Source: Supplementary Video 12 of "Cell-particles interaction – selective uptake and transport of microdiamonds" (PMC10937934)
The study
The authors add 1 µm fluorescent microdiamonds or latex beads to cultured mouse embryonic fibroblasts (MEF 3T3), film the cells live, and test what the motor proteins myosin-II and myosin-X do in cell-particle interaction.

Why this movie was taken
It belongs to the myosin-II inhibition experiments. Cells are treated with blebbistatin (Bleb), a myosin-II inhibitor used at 20 µM in this study, and the drug is washed out of the sample after 6 h. Single panel: a grey image of the cells, apparently transmitted light, with a red overlay. Red is most likely the fluorescence of the microdiamonds, but the text for this movie does not say so, and the nature of the large red objects is not stated. The printed clock runs from 0 to 945 min over 190 frames, about 5 min apart. It is not stated whether 0 min is the addition of Bleb, nor which frame is the washout; the field may shift when the medium is changed. Scale bar 10 µm.

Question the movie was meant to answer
What do the shape and the edge activity of the cells look like while blebbistatin is present and after it is washed out?

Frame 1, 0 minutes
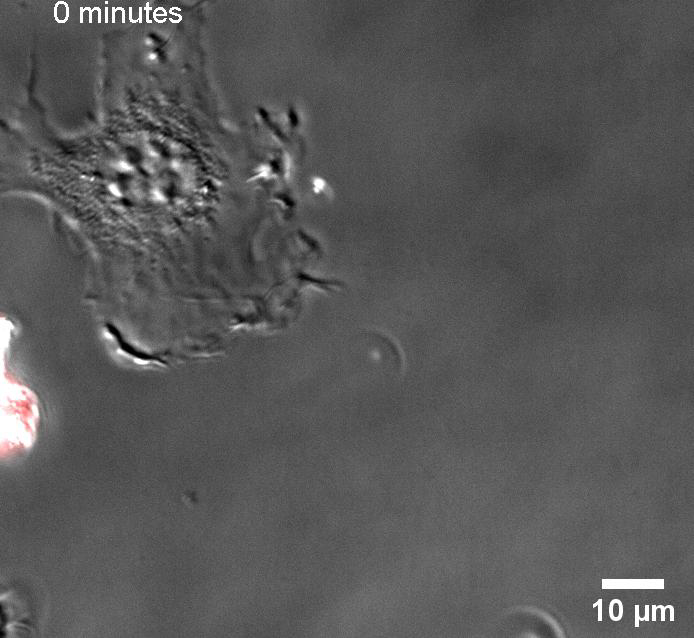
The fibroblast here is well spread on its substrate, with an active margin and no sign yet of lost contractile shape. Its nucleus, with prominent nucleoli, sits in a thick granular zone crowded with organelles, surrounded by a thin, flat lamella. In fibroblasts generally, Arp2/3-driven actin polymerisation pushes the edge outward, while myosin-II pulls on actin bundles anchored at adhesions, drawing actin rearward, bracing the cell and retracting its trailing parts. Both sides of that balance seem to be present: folded, high-contrast ridges along the free margin look like ruffles, where lamellipodium has lifted off the substrate, and the smooth inward-curving border between two extensions is the shape expected of an edge under tension between adhesions.

Blebbistatin holds myosin-II in a state that binds actin only weakly, so the experiment asks which features depend on contraction and whether they return after washout. In other fibroblasts, the drug leaves protrusion running but produces long, branched, poorly retracted tails. This cell shows little of that, so the drug has probably had little time to act, though one frame cannot establish when it was added. The intensely labelled mass nearby may be a particle-laden cell or a microdiamond aggregate; it is not touching this cell's visible margin.

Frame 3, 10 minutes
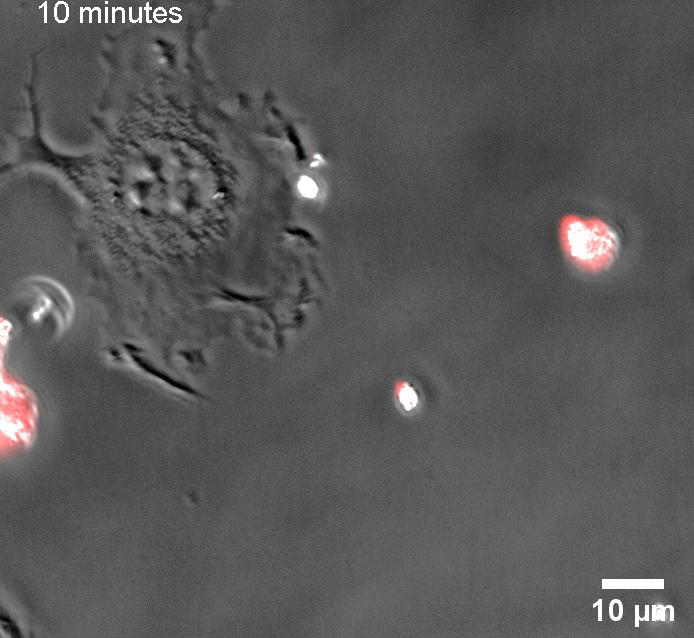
The fibroblast is still driving actin-based protrusion, while one of its broad extensions collapses into a narrow, forked tail. Over the first five minutes the extension stayed wide. By 10 minutes its borders have drawn inward and granular cytoplasm has left it, while the far ends still appear anchored. Early myosin-II inhibition could explain this: a slackening cortex no longer supports a broad sheet, but the adhesions hold on. Ordinary retraction by still-active myosin would look similar this early. The side of the upper extension has also changed from smooth to jagged, consistent with falling edge tension. Ruffles keep changing shape along the free margin, and a long new ridge at the lower edge shows that lamellipodial assembly continues.

Labelled clumps have appeared beyond the cell, and the larger shifts several micrometres while the fibroblast stays put. They are probably microdiamond aggregates settling from the medium, which makes that reading likelier for the earlier mass too. A refractile body without overlay sits at the ruffling margin, but uptake is not evident.

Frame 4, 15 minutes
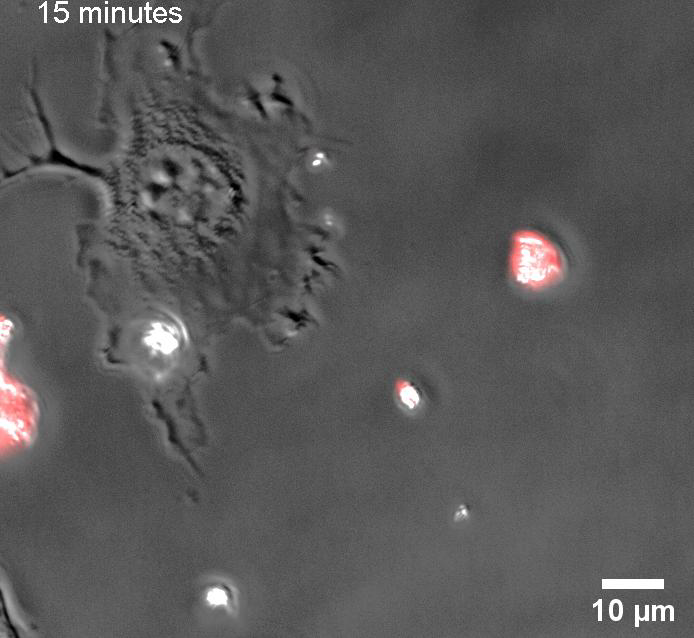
The fibroblast is changing into a branched shape, still building actin at its edges while losing the broad sheets between its anchored points. The forked extension has thinned to a narrow stalk with fine, straight branches. The nucleus and granular cytoplasm have moved about 3 µm away from it, while nearby labelled clumps stayed put, so this is not a field shift. The branches hold, so adhesions there probably outlast the cytoplasm around them. This fits failing myosin-II support, but straight branches and smooth concave borders suggest some tension remains.

At the lower edge, the broad ruffling front has become a tapered process reaching about 12 µm farther, while the margin beside it has drawn inward. Actin assembly can therefore still extend the cell quickly, but locally. Ruffles persist on the opposite margin.

A refractile, unlabelled body now overlies the lower lamella; uptake cannot be judged. The larger labelled clump moved about 9 µm toward the cell without touching it, so it is probably drifting loose.

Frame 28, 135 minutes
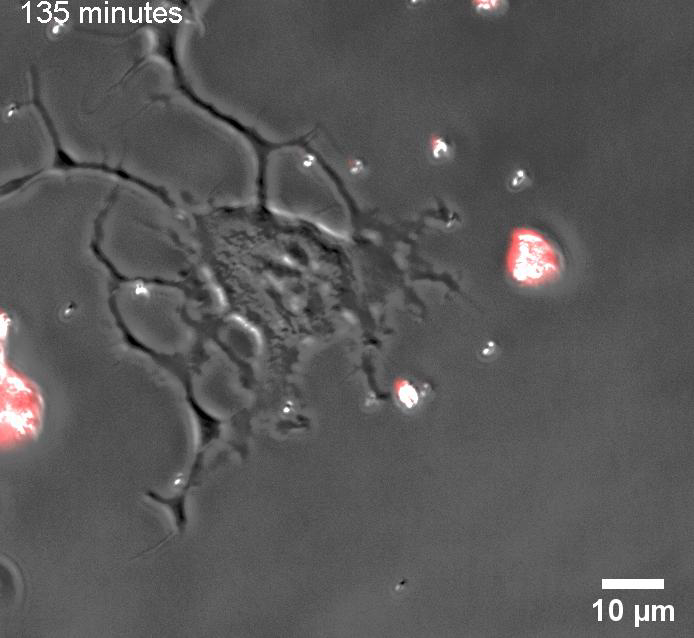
The fibroblast has become arborised: it keeps protruding but no longer reels in what it leaves behind. The nucleus moved about 20 µm away from the anchored tail fork, mostly by 55 minutes, then slowed. The fork stayed put, so its stalk lengthened as the body left. This strengthens the case for myosin-II inhibition, since ordinary retraction should have freed or shortened the tails. Forward movement probably comes from actin assembly and adhesion at the leading side, where short, branching, jagged processes keep remodelling.

Between 35 and 95 minutes the broad lower sheet narrowed into branching strands, leaving open loops, probably because a weakened actin network cannot hold a continuous lamella between adhesions. New lamella later spread beneath the body, narrowing one gap. Smooth concave borders imply some remaining tension, from membrane or residual contractility.

One process reached the small labelled clump by 95 minutes without displacing it. The larger clump has stayed still, so it has settled rather than drifting loose, and the unlabelled body over the lamella is gone.

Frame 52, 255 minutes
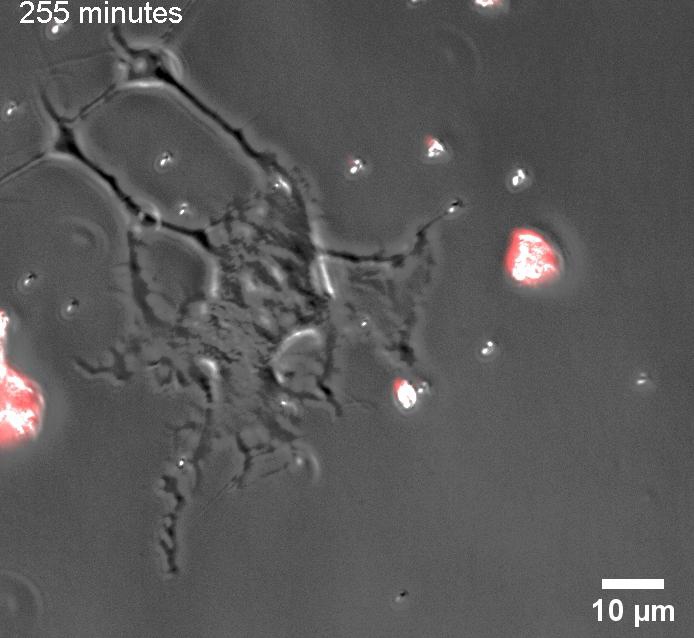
The fibroblast has largely stopped moving away from its tail and is remodelling in place, with its actin still rebuilding sheets that it cannot keep whole. The nucleus has shifted only a few micrometres, while granular cytoplasm has spread into the lower body. Between 195 and 215 minutes, jagged lamella replaced the outer strands of the loops beside the body, but a new gap opened opposite and widened until about 235 minutes. Protrusion can therefore restore a lamella, but weak contractile bracing probably leaves it unstable.

The cell also draws in small unlabelled particles. One near the tip of the lower process travels about 13 µm to its base between 175 and 215 minutes, although the process lengthens by roughly 7 µm; another rides a loop strand about 12 µm onto the tail stalk. Free particles stay put, so rearward flow of actin or membrane probably carries these. In Swiss 3T3 fibroblasts, blebbistatin barely slows beads carried on the lamellipodium (PMC5299216). Uptake cannot be judged.

The tail stalks persist; one has straightened, so some tension remains, and its junction has swollen. The process touching the small labelled clump has withdrawn without moving it. Nothing yet suggests contractile recovery or marks washout.

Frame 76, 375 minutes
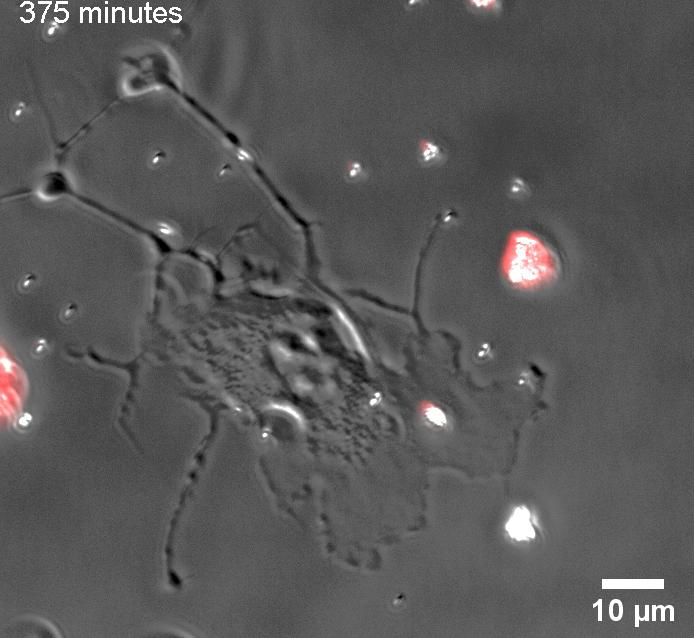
The fibroblast is migrating again, led by a thin lamella opposite the tails: the nucleus moves more than 10 µm that way, so the pause at 255 minutes was temporary. Actin assembly filled the gap beside the body by 275 minutes, passed through jagged, folded stages, then formed a broad sheet by 355.

The lamella reached the small labelled clump by 275 minutes. The clump moved about 3 µm toward the body by 285, then advanced about 8 µm with the cell. Isolated clumps stayed put, so it is probably bound to the cell and first carried by retrograde actin flow; uptake is unproven.

The nearer tail junction, previously stable, slid about 6 µm and rounded, implying tension and weakening anchorage, though the stalks persist.

Between 370 and 375 minutes, an unlabelled clump appeared, the large labelled mass changed abruptly and the field shifted slightly; nothing comparable happens around 360. The medium was therefore probably disturbed here, close to six hours on the clock, which makes washout plausible. The lamella predates it and cannot be credited to recovered myosin-II.

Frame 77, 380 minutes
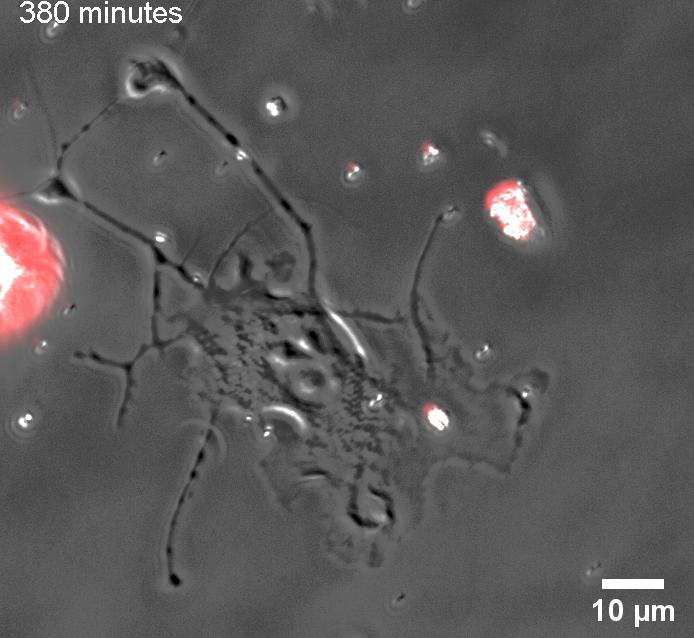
The fibroblast abruptly comes under higher tension, the first change that could mark returning contractility. In five minutes its rear sheet draws in by several micrometres, leaving taut strands between body and tail. The nearer junction, rounded before, is pulled into a triangle where three strands meet, and wavy side branches straighten. The nucleus and most tips hardly move, so the adhesions are holding while the cytoplasm between them tightens.

At the front, the lamella folds into a ring-like ruffle and a thick ridge, so actin is still assembling, perhaps with stronger rearward pull. The clump it carries stays put.

The medium is probably still being disturbed. The large labelled mass jumps about 19 µm to lie beside the nearer junction, presenting a smooth, rounded outline, and a labelled aggregate on the opposite side moves about 9 µm, while small particles hold position. Such bodies were presumably loosely attached and pushed by flow. Washout therefore fits the interval from 370 to 380 minutes. Blebbistatin's block is reversible, and in REF52 fibroblasts actin arcs form along concave edges 3-5 minutes after washout (PMC3396643), so rapid recovery is plausible. Fluid shear could also tighten the strands. Persistent tail shortening would favour recovery.

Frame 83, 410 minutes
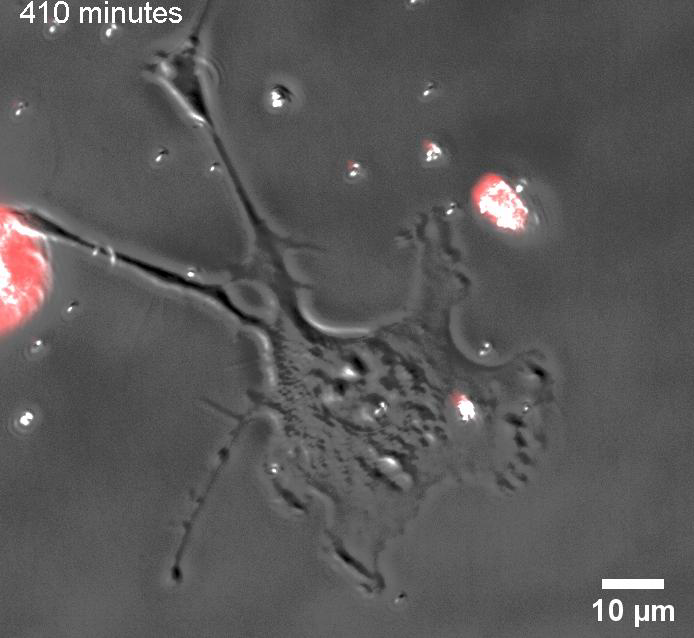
The fibroblast now behaves like a contracting cell: it pulls in old branches while still pushing its front forward. This sustained shortening supports myosin-II recovery after washout, most likely at 370-380 minutes, and brief fluid shear explains it poorly.

The strand linking the two tail junctions thins by 390 minutes and is gone by about 400. The nearer junction shifts several micrometres outward, up against the displaced labelled mass; the forces on it have become unbalanced, and attachment to the mass may add to them. The forked side branch holds until 400, then disappears by 405, so its adhesions have probably given way. The kinked upper stalk straightens by 395; cytoplasm then fills both stalk bases, and smooth concave arcs replace ragged borders between anchors. The beaded lower process still holds, so retraction is incomplete.

The nucleus advances about 9-10 µm, nearly twice as far as the carried clump. At the front, a thin process widens into a leaf-like lamella by 385 and keeps folding, so returning contractility has not stopped actin-driven protrusion.

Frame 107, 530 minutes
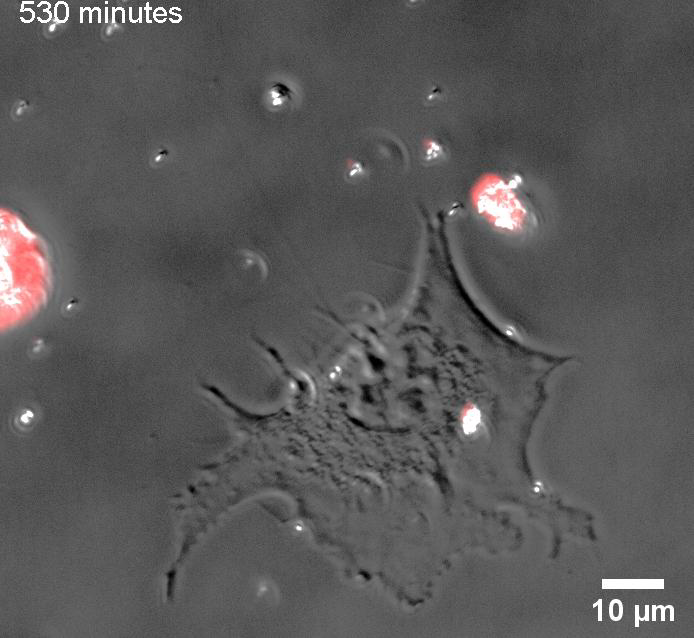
The fibroblast clears its long tails and becomes a compact polygon, the strongest evidence yet that myosin-II contractility has returned after washout. The tail reaching the large labelled mass thickens, then disappears between 430 and 450 minutes; the mass does not move. The upper tail first swells as cytoplasm fills it, then lets go: by 490 minutes its free, beaded end is in view, and by 510 it has shortened by at least 35 µm, leaving a stub that the body absorbs by 530. Slow loading followed by fast recoil suggests that adhesion release, under rising tension, was the limiting step.

The lower process takes another route: its tip holds while cytoplasm and lamella widen its base into a sheet. At the front, the folded lamella gives way to smooth concave arcs between pointed corners, as expected when contractile edges pull on anchors. Ragged lamella still forms along the lower margin, so protrusion continues, but now within a braced outline. The nucleus and carried clump barely move: this is tail retraction and reshaping rather than net migration.

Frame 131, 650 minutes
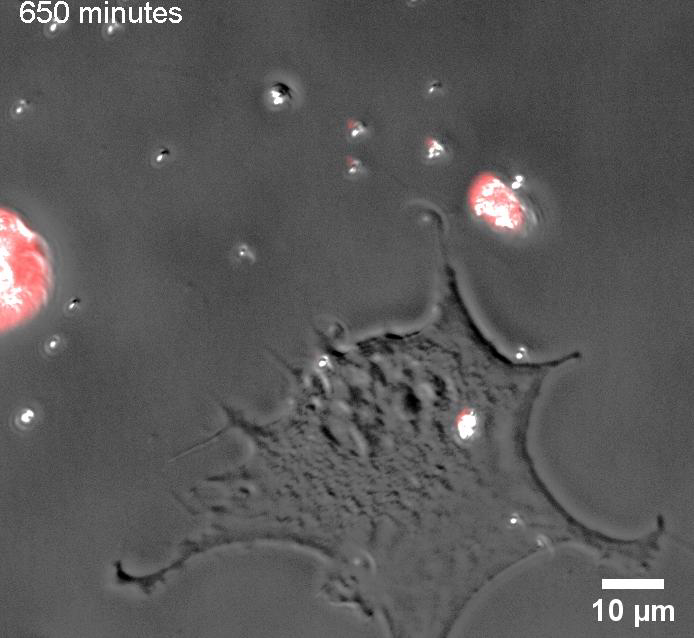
The fibroblast keeps its tensed, polygonal outline while redistributing its protrusions, suggesting that contraction and actin assembly now work together. The lower lamella spreads out of view by 570 minutes. Its ragged flanks then give way, by about 610, to smooth concave arcs, so the new sheet is braced rather than breaking into the open loops seen earlier, as expected with recovered myosin-II. Folded ruffles at 550 and 590 show that protrusion continues within that frame.

The upper corner narrows while its tip holds until about 610, then retracts roughly 8 µm by 650, leaving a thin, curled thread; adhesion again seems to be what delays retraction. Meanwhile the lower-right process extends by about 11 µm, and the lower-left tip, long stationary, advances about 7 µm between 610 and 630. Contractility therefore limits these processes without abolishing them.

The nucleus and carried clump barely move: the cell is reshaping more than migrating. The clump's uptake remains unresolved.

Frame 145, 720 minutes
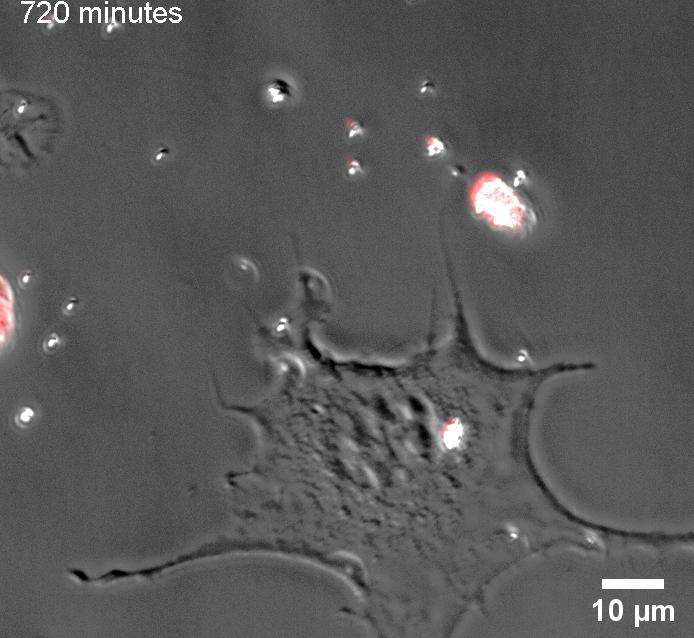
The fibroblast is turning its polygon into a body with long arms, gathering cytoplasm in from its upper corner while extending two lower processes. The upper margin draws down by about 6 µm into a concave arc and the corner's thick base retreats by a similar 5 µm, gradually rather than in one step. Meanwhile the lower-left tip advances about 7 µm, and the lower-right process leaves view by 685. Smooth arcs join the arms, so tension still probably shapes edges between adhesions, as expected with recovered myosin-II.

The thread above that corner is not simply a retraction remnant, as the last note implied: it curls, lengthens and straightens, so it is probably an active, filopodium-like process. Similar threads at the left corners swing and change length.

A ruffling protrusion builds at the upper-left corner after 660. A small particle there moves about 9 µm outward with it, so it is probably attached to the advancing edge. The carried clump shifts only 2-3 µm.

By 720 a thin, folded sheet, probably a neighbouring cell's lamella, has entered over a stationary particle. The adjacent labelled mass recedes after 705, perhaps pulled by that cell.

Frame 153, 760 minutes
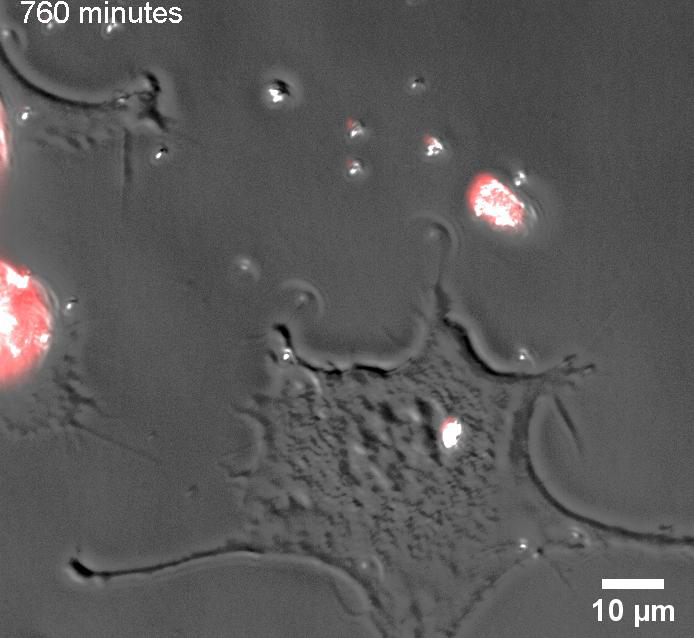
The focal fibroblast holds its tensed polygon in place and keeps recycling its corners, while the labelled mass beside it now behaves like the load of a migrating neighbour. A ragged lamella emerges beside the mass by 730 minutes and folds at 735, and the mass advances about 6 µm behind it. One previously still particle shifts toward the mass at 745, as retrograde actin flow could drive. This weakens the early free-aggregate reading. A second lamella, from the same cell or another, advances about 17 µm and gains a smooth concave border by 755, suggesting that tension between anchors is not peculiar to one cell. Below it, a second labelled body comes faintly into view after 740 and is distinct by 760, with unlabelled space between it and the first, so the neighbourhood probably holds two loaded cells.

In the focal cell, the ruffling upper-left protrusion collapses after 745, carrying its attached particle about 5 µm back. The upper threads converge by 735, and cytoplasm fills a sharper corner beneath them. The right-hand tip bends, then frays into fine processes. The lower-left arm stays anchored; the nucleus and carried clump barely move.

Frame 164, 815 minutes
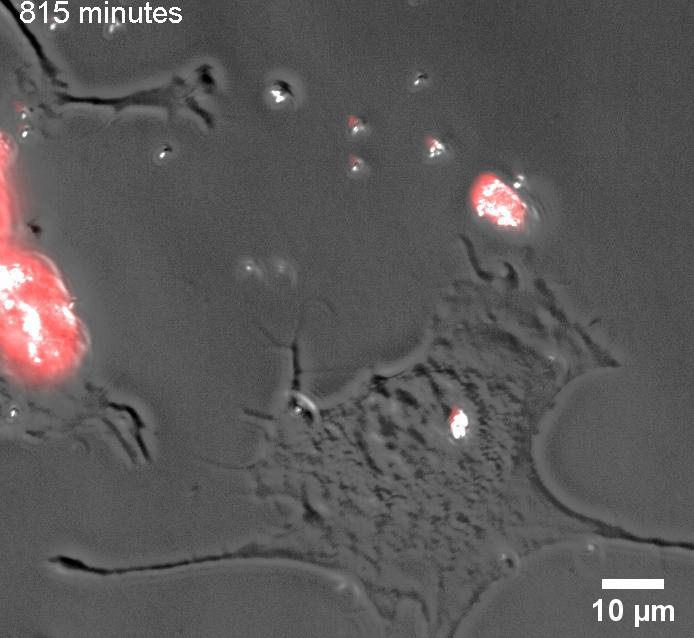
The fibroblast polarises toward its upper-right side, where a burst of actin assembly replaces a tensed concave edge with a broad lamella. The arc between the upper corner and right-hand tip roughens at 780 minutes; by 790 a sheet has advanced roughly 10 µm across it, then it folds into ruffles and fills out to the tip by 815. Local Rac and Arp2/3 activation is the probable driver. Smooth arcs persist elsewhere, so recovered contractility shapes the outline without preventing rapid spreading. The front comes within a few micrometres of the labelled aggregate, which does not move.

The upper-left corner continues to withdraw, carrying its particle about 9 µm inward, more than half of it by 770. Retraction therefore precedes the burst, but a causal link is only a guess. The nucleus and carried clump still barely move.

In the neighbouring area, the two labelled bodies stay apart until about 800 minutes and then come into contact by 805-815. The first lengthens and advances about 6 µm, mainly after 800, favouring deformable, particle-laden cell bodies over rigid aggregates. The other lamella narrows into a fork-tipped process, most sharply after 805.

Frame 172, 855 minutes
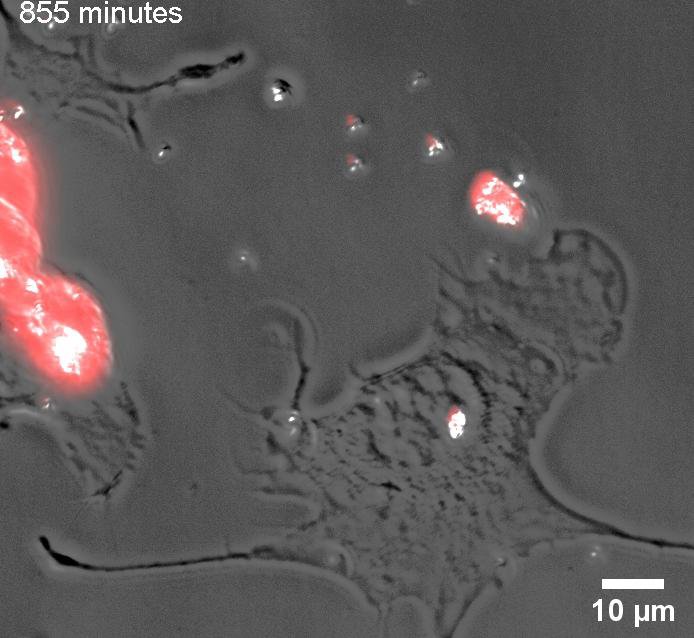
The fibroblast turns its leading sheet into a rounded lobe reaching past the labelled aggregate, so the burst of actin assembly continues, though unevenly. The pointed right-hand tip collapses and frays by 830 minutes. Ridges then fold along the edge at 835 and 840, and most of the gain comes after 850, when the upper margin advances roughly 7-8 µm within five minutes. At such speed, a folded ruffle probably flattened as new actin was assembled. The aggregate stays put, while the deep concave arc and anchored arms persist: protrusion is concentrated in one sector of a tensed outline. The left margin partly draws in, leaving fine processes, while the nucleus and carried clump barely move.

The two neighbouring labelled bodies each advance about 4 µm and press together, sharing one two-lobed outline. As they were apart earlier, this is contact or overlap and not one body dividing. The lamella beside the lower one sends a thin process toward the focal cell by 830, but this withdraws without visible contact and a ragged fan replaces it. The upper process also broadens into a ruffling tip, then becomes slender and lengthens.

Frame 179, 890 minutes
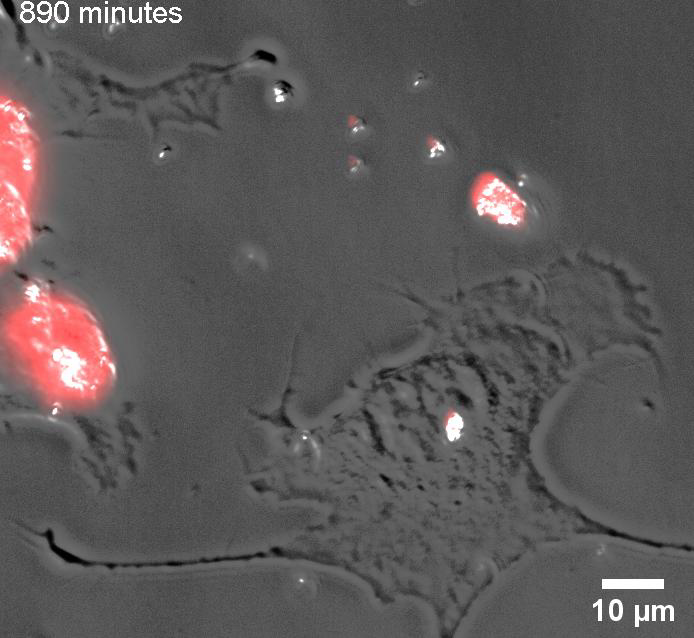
The two neighbouring particle-laden bodies part again after their brief contact. Their shared waist narrows by 870 minutes and a gap opens between 880 and 890, while both shift by no more than a few micrometres. Because they were already apart before about 800, two adjoining cells pulling away from each other explain this better than cytokinesis, although a link beyond the field cannot be excluded. Dark strands in the gap are probably cell processes or retraction fibres. The fan below the lower body shrinks, while the upper process withdraws its side branch and then, after 885, spreads a ragged lamella along its shaft.

The focal fibroblast redirects its front: by 860 the lobe extends about 5 µm sideways, past the deep concave arc, and its upper margin draws back from the aggregate. The edge then turns ragged and stops gaining ground, so the burst has stalled. The opposite corner's curled fold collapses to a thread and its particle moves about 3 µm inward. Anchored arms, nucleus and carried clump hold.

